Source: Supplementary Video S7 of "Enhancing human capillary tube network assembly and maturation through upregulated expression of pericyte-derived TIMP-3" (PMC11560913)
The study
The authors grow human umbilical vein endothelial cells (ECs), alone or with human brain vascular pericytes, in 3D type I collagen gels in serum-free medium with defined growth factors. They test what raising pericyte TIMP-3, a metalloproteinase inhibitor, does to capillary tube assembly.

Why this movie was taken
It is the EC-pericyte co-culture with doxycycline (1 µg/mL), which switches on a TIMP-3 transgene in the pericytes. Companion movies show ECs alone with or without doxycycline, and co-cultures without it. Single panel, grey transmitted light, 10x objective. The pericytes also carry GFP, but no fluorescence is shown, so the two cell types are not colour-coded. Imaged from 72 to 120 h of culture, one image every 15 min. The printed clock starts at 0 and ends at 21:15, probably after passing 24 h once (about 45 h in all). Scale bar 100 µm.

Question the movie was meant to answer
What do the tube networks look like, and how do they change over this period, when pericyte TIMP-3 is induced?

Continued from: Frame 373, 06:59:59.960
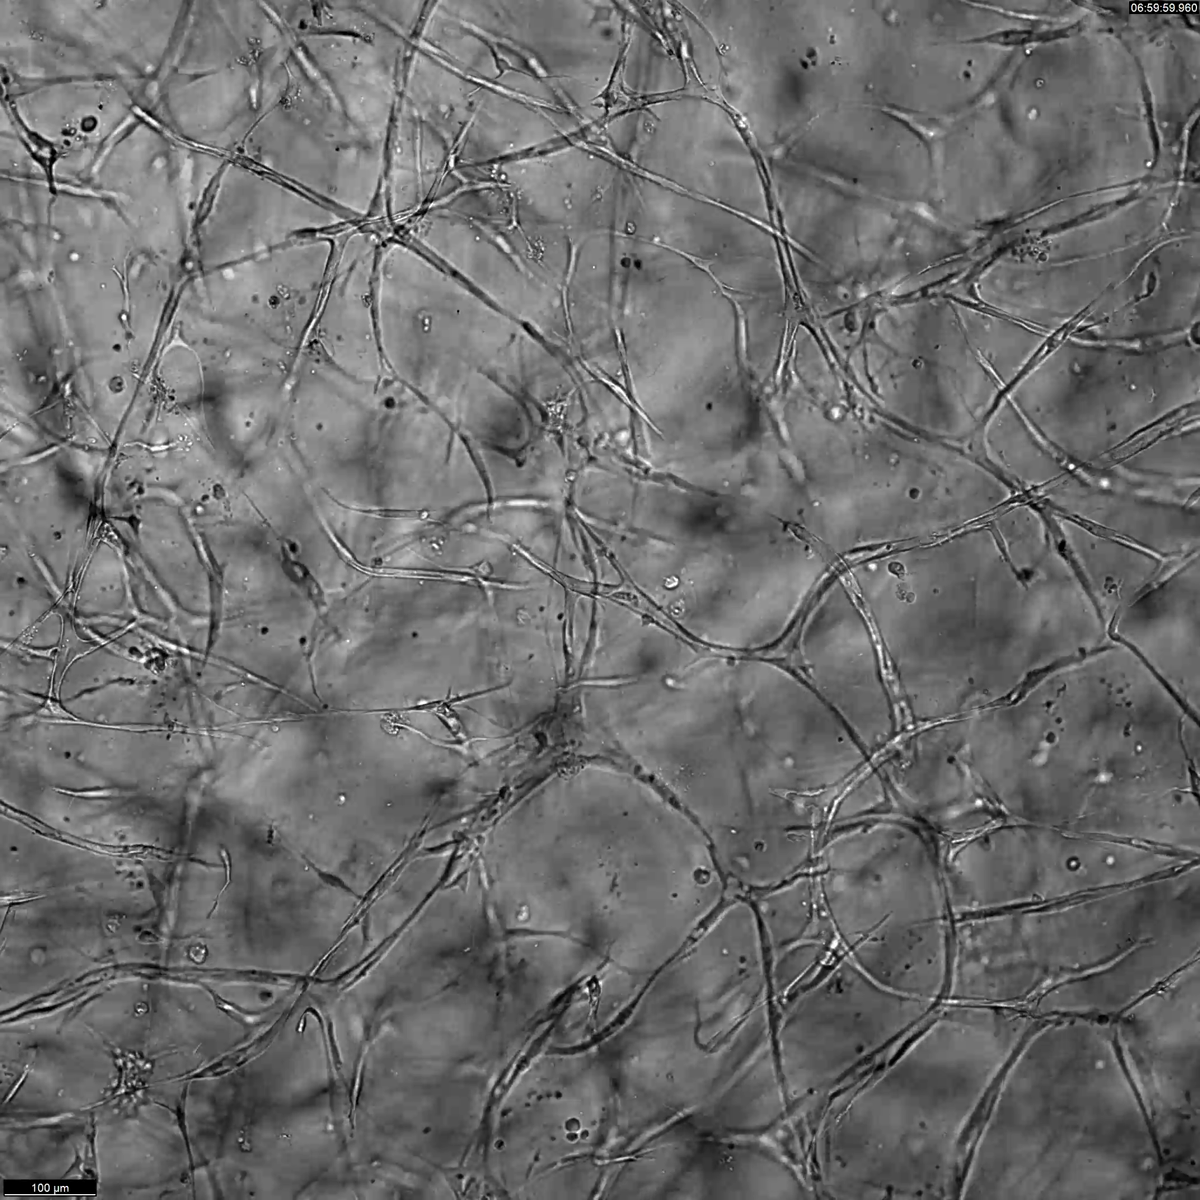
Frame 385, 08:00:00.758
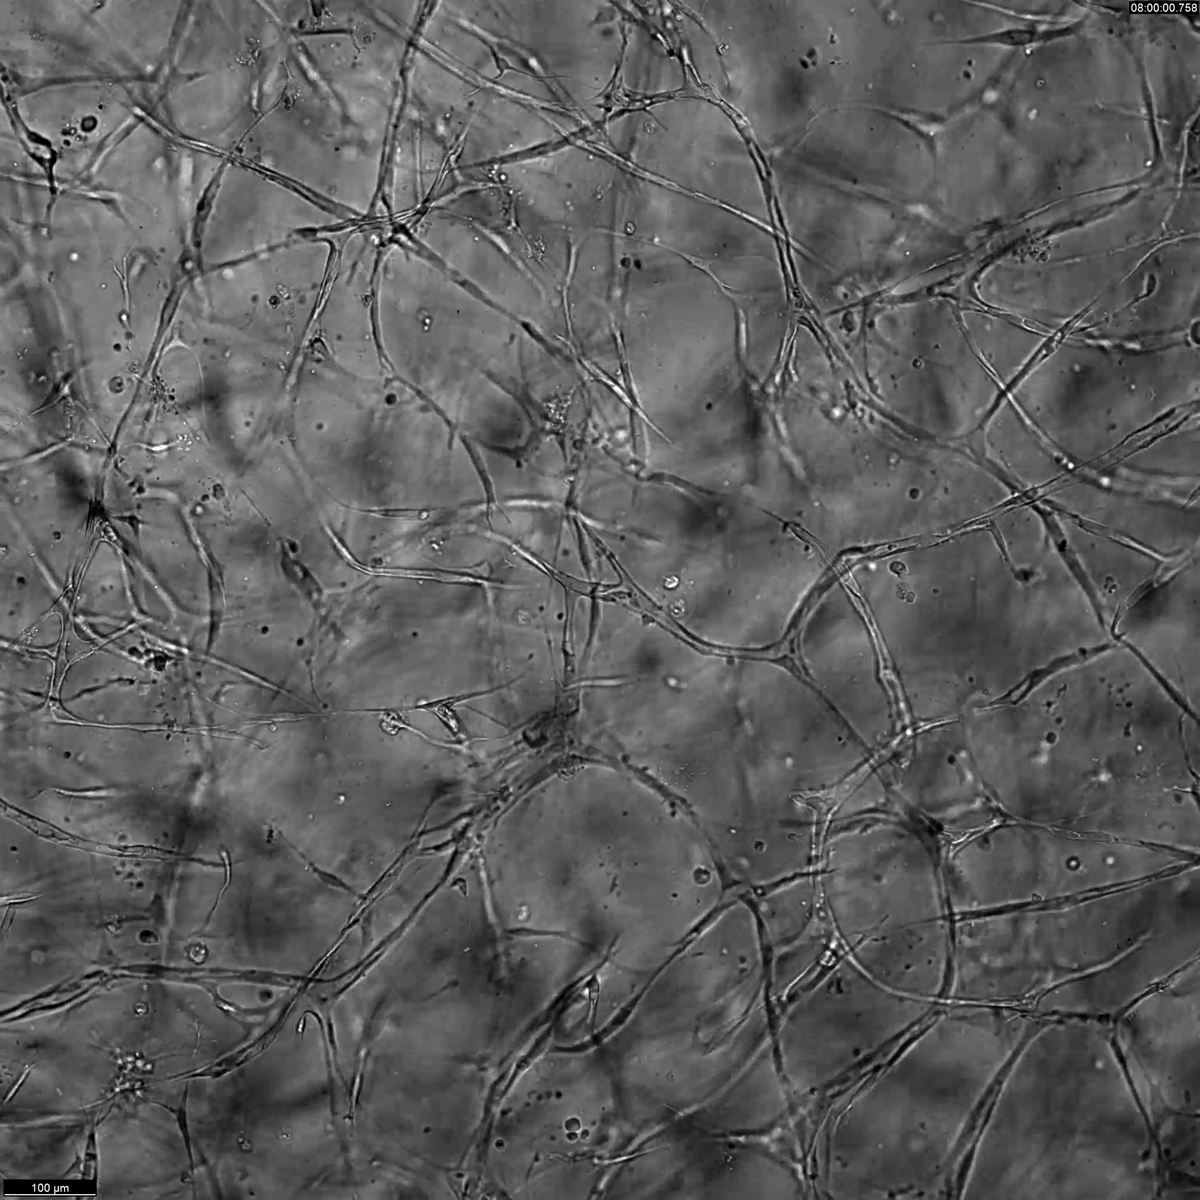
The cells hold the damaged diagonal cord by a thread while letting weaker processes go. Right of centre, the spiky knot keeps its strand to the arched cord, and a fine thread again runs back from the knot toward the stump of the cord it parted from. The break is therefore partial, or was briefly bridged, but little cytoplasm has refilled it. At centre-left, the descending process advances only slightly toward the cord below.

Elsewhere, the side tip on the left limb of the large loop shortens by about 20 µm into a compact, spiky end, as expected when adhesions release and the cortex contracts. The nearby hairpin becomes fainter and finer. At lower left, the granular cell cluster loosens into rounder, bead-like bodies, probably fragments of a dying cell, without visible damage spreading along the adjoining cord.

Near the apex of the large arch, a dark, rounded profile emerges late; it may be a contracting cell or a vacuole. Otherwise, the cords remain narrow, so remodelling continues under TIMP-3 induction without clear lumen widening.

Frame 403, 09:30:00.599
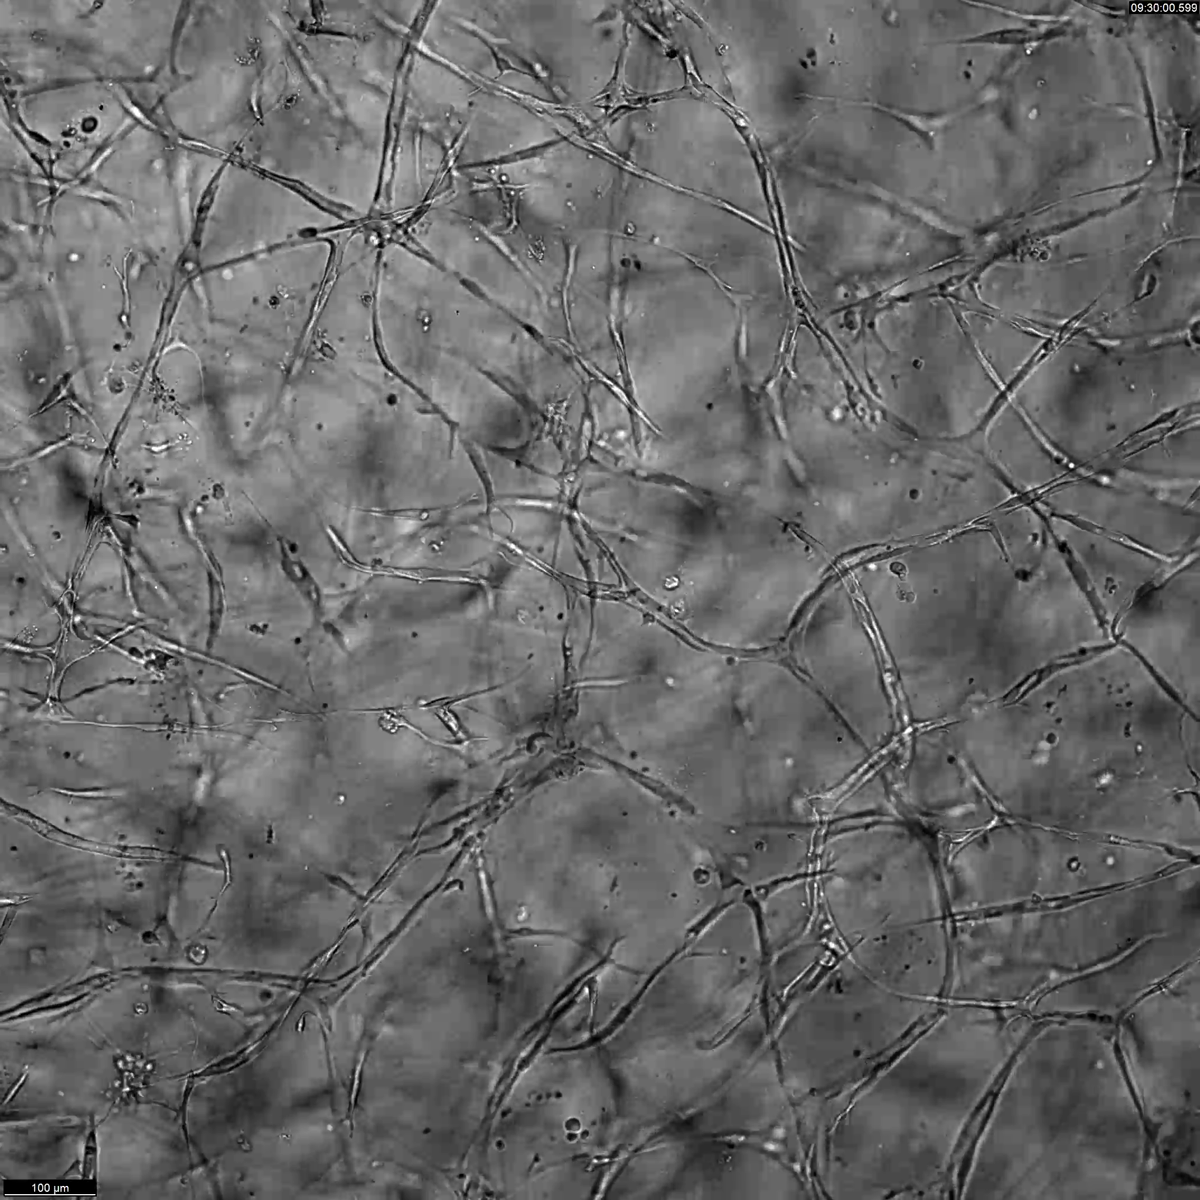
The cells keep the main network in place this interval while individual cells shift their bodies and processes. Left of centre, the spindle-shaped cell extends gradually downward: its once faint, forked lower end fills into a second thick segment, so it now reaches roughly 40 µm farther. This fits a cell moving its cytoplasm along an existing process, which needs little new matrix cutting and argues against its dying. Beside the upper-left hub, a short, dark forked process takes shape by mid-interval near the earlier granular debris, perhaps a surviving cell or a neighbour reaching into that space.

The fine thread across the broken diagonal right of centre is lost again, consistent with a weak link failing under tension. The right limb of the large arch also looks interrupted, and below the upper-left hub the upper arm of the bent process fades. These last two changes come late, alongside a focus shift, so I would not yet call them breaks. The dark profile near the arch apex also fades then, leaving a vacuole unsupported.

Motility thus persists under TIMP-3 induction, still without a clearly widening lumen.

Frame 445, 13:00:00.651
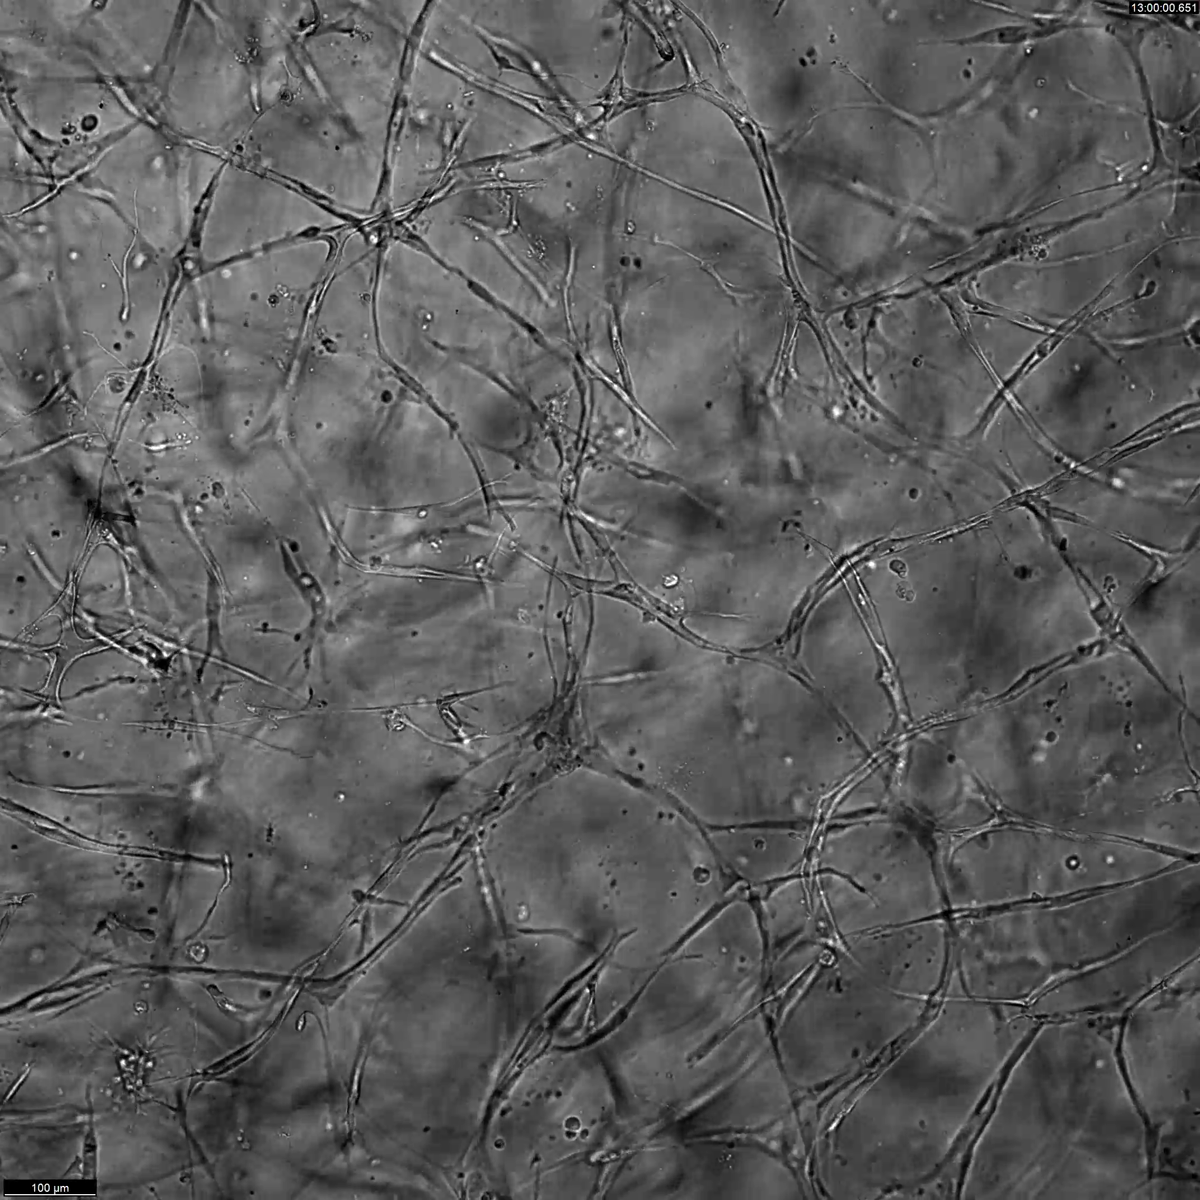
The cells recover faded links on the left but leave a broken cord unrepaired right of centre. Below the upper-left hub, the upper arm of the bent process sharpens again along the track it occupied earlier and meets the branch descending from the hub at a small, distinct node. The arm was faintly traceable in between, so its cell probably thinned and refilled it, or it moved through the focal plane; this is not a new invasion of collagen. Reuse of an existing tunnel would fit.

The neighbouring spindle-shaped cell draws in its thick lower segment, leaving a shorter body with fine branches, so its earlier downward extension was exploratory rather than lasting. The large arch's right limb is continuous again, making the earlier gap doubtful as a break, and a crosspiece now appears to reach it. At lower right, the thin curved link below the large loop is interrupted, probably by retraction.

Right of centre, the diagonal cord stays parted: its stump bends down into the gel, while the spiky knot shrinks on a thinning strand. The new far-right junction holds and its arms fill out. Cords still exchange links without obvious lumen widening.

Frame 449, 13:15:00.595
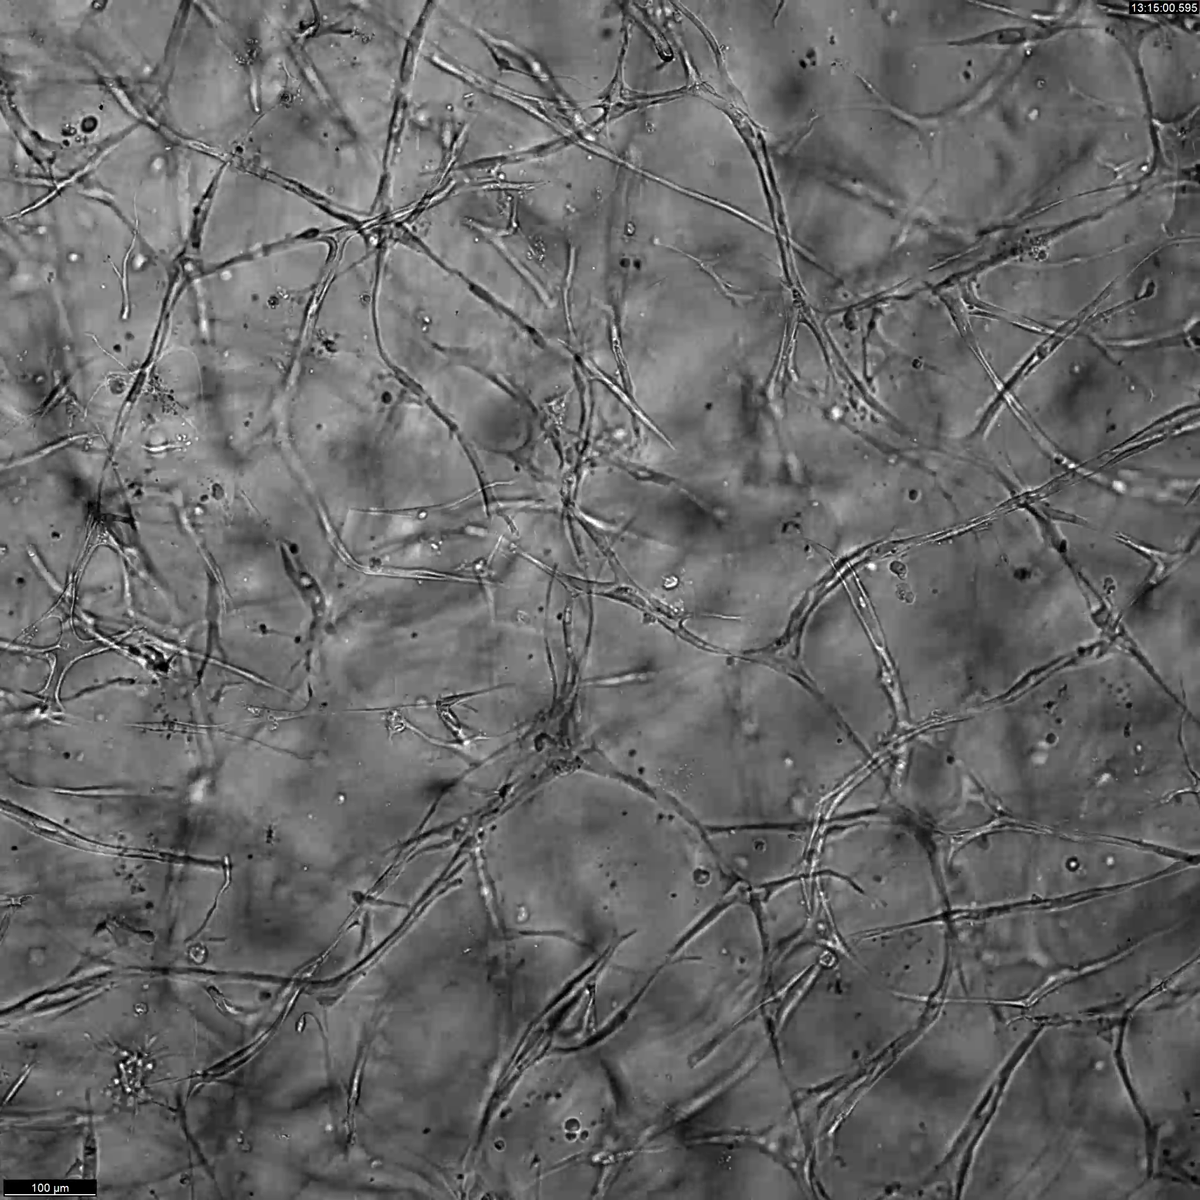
The cells hold almost the whole network in place over this quarter hour, as expected for one imaging step when most tips move only tens of micrometres per hour. The restored strand below the upper-left hub still meets the descending branch, so the recovery has not immediately reversed, although overlap in depth is still possible. The neighbouring spindle-shaped cell also stays short, with only fine branches below it, so its thick lower segment is not re-extending.

The clearest possible change is at the far right, where the thin process between the long diagonal cord and the small Y-shaped cell now looks interrupted. Its cell may be retracting as an adhesion releases, but a slight focus shift could hide so fine a link. No cord visibly widens or collapses, so this step adds nothing new about how TIMP-3 affects lumen expansion.

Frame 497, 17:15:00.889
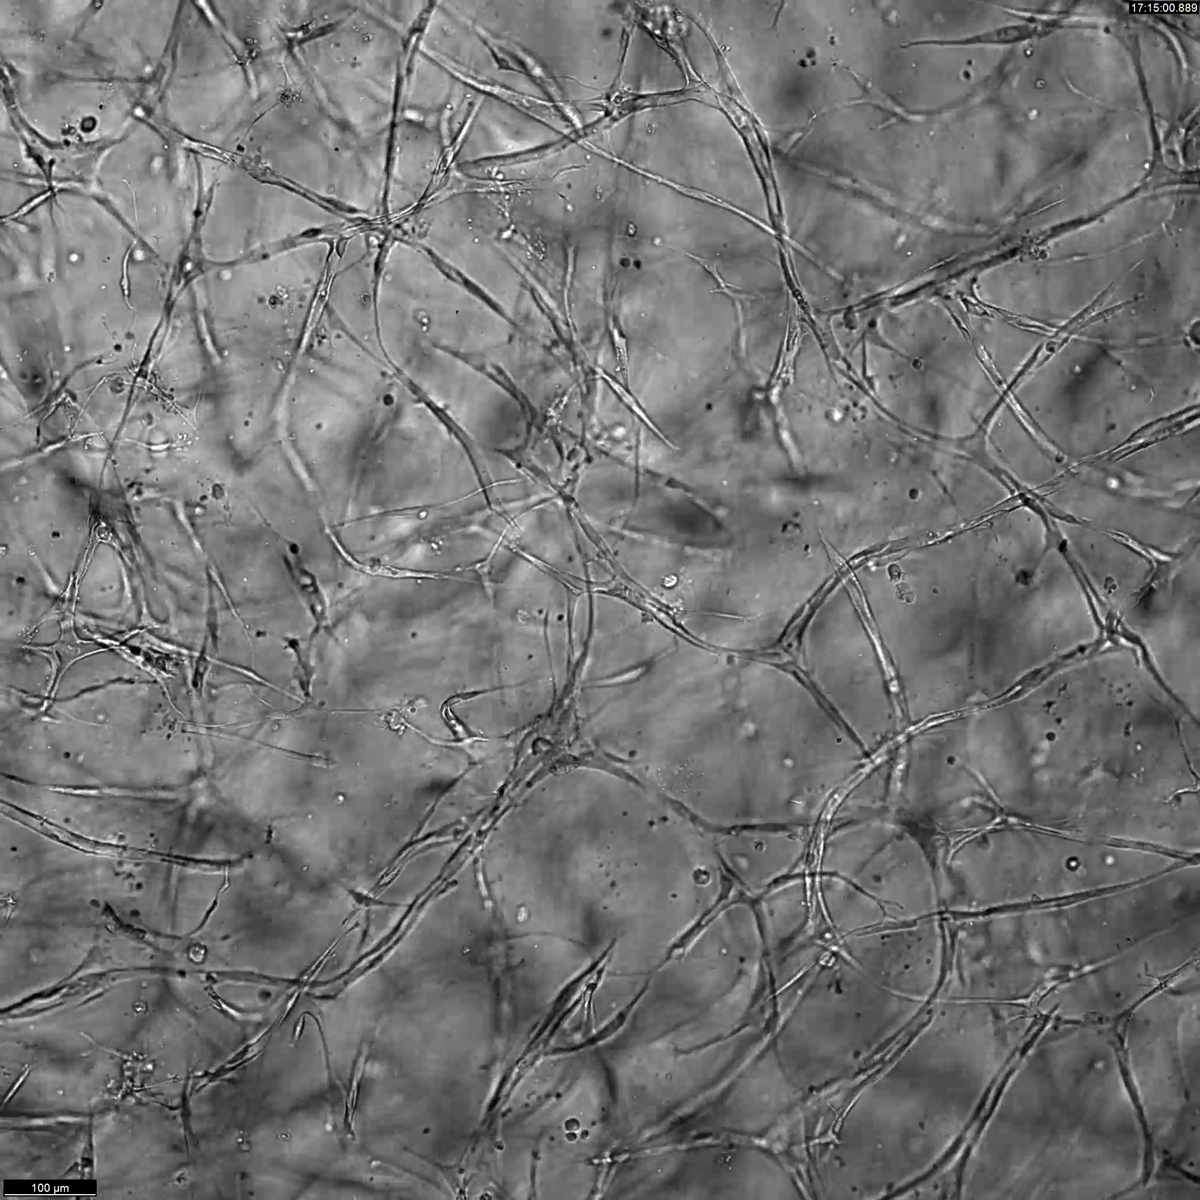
The cells are adding cross-links while drawing material out of other routes. Below the upper-left hub, a fine process bridges the descending branch and the long curved process, while the cord joining the hub to the left-hand branch point thins but holds. The hub's lower-right diagonal cord loses contact at its far end by mid-interval, leaving a spindle-shaped cell with a free tip, probably because its distal adhesion released. Toward the upper right, a small forked cell sends a process roughly 80–90 µm down to a neighbouring branch, perhaps through an existing tunnel, though depth overlap could mimic contact. At the far right, the Y-shaped cell is again joined to the diagonal cord.

The thin cord descending from the lower-central junction also loses its far end. Right of centre, the spiky knot's strand to the arched cord is gone, leaving dark fragments and a short tip on the arch, so that route is lost.

Nearby, a lens-shaped profile is bounded above by the bent stump of the broken cord and below by an older process, around a patch that was already dark and out of focus. It is probably two strands, not a lumen. Other cords remain narrow under TIMP-3 induction.

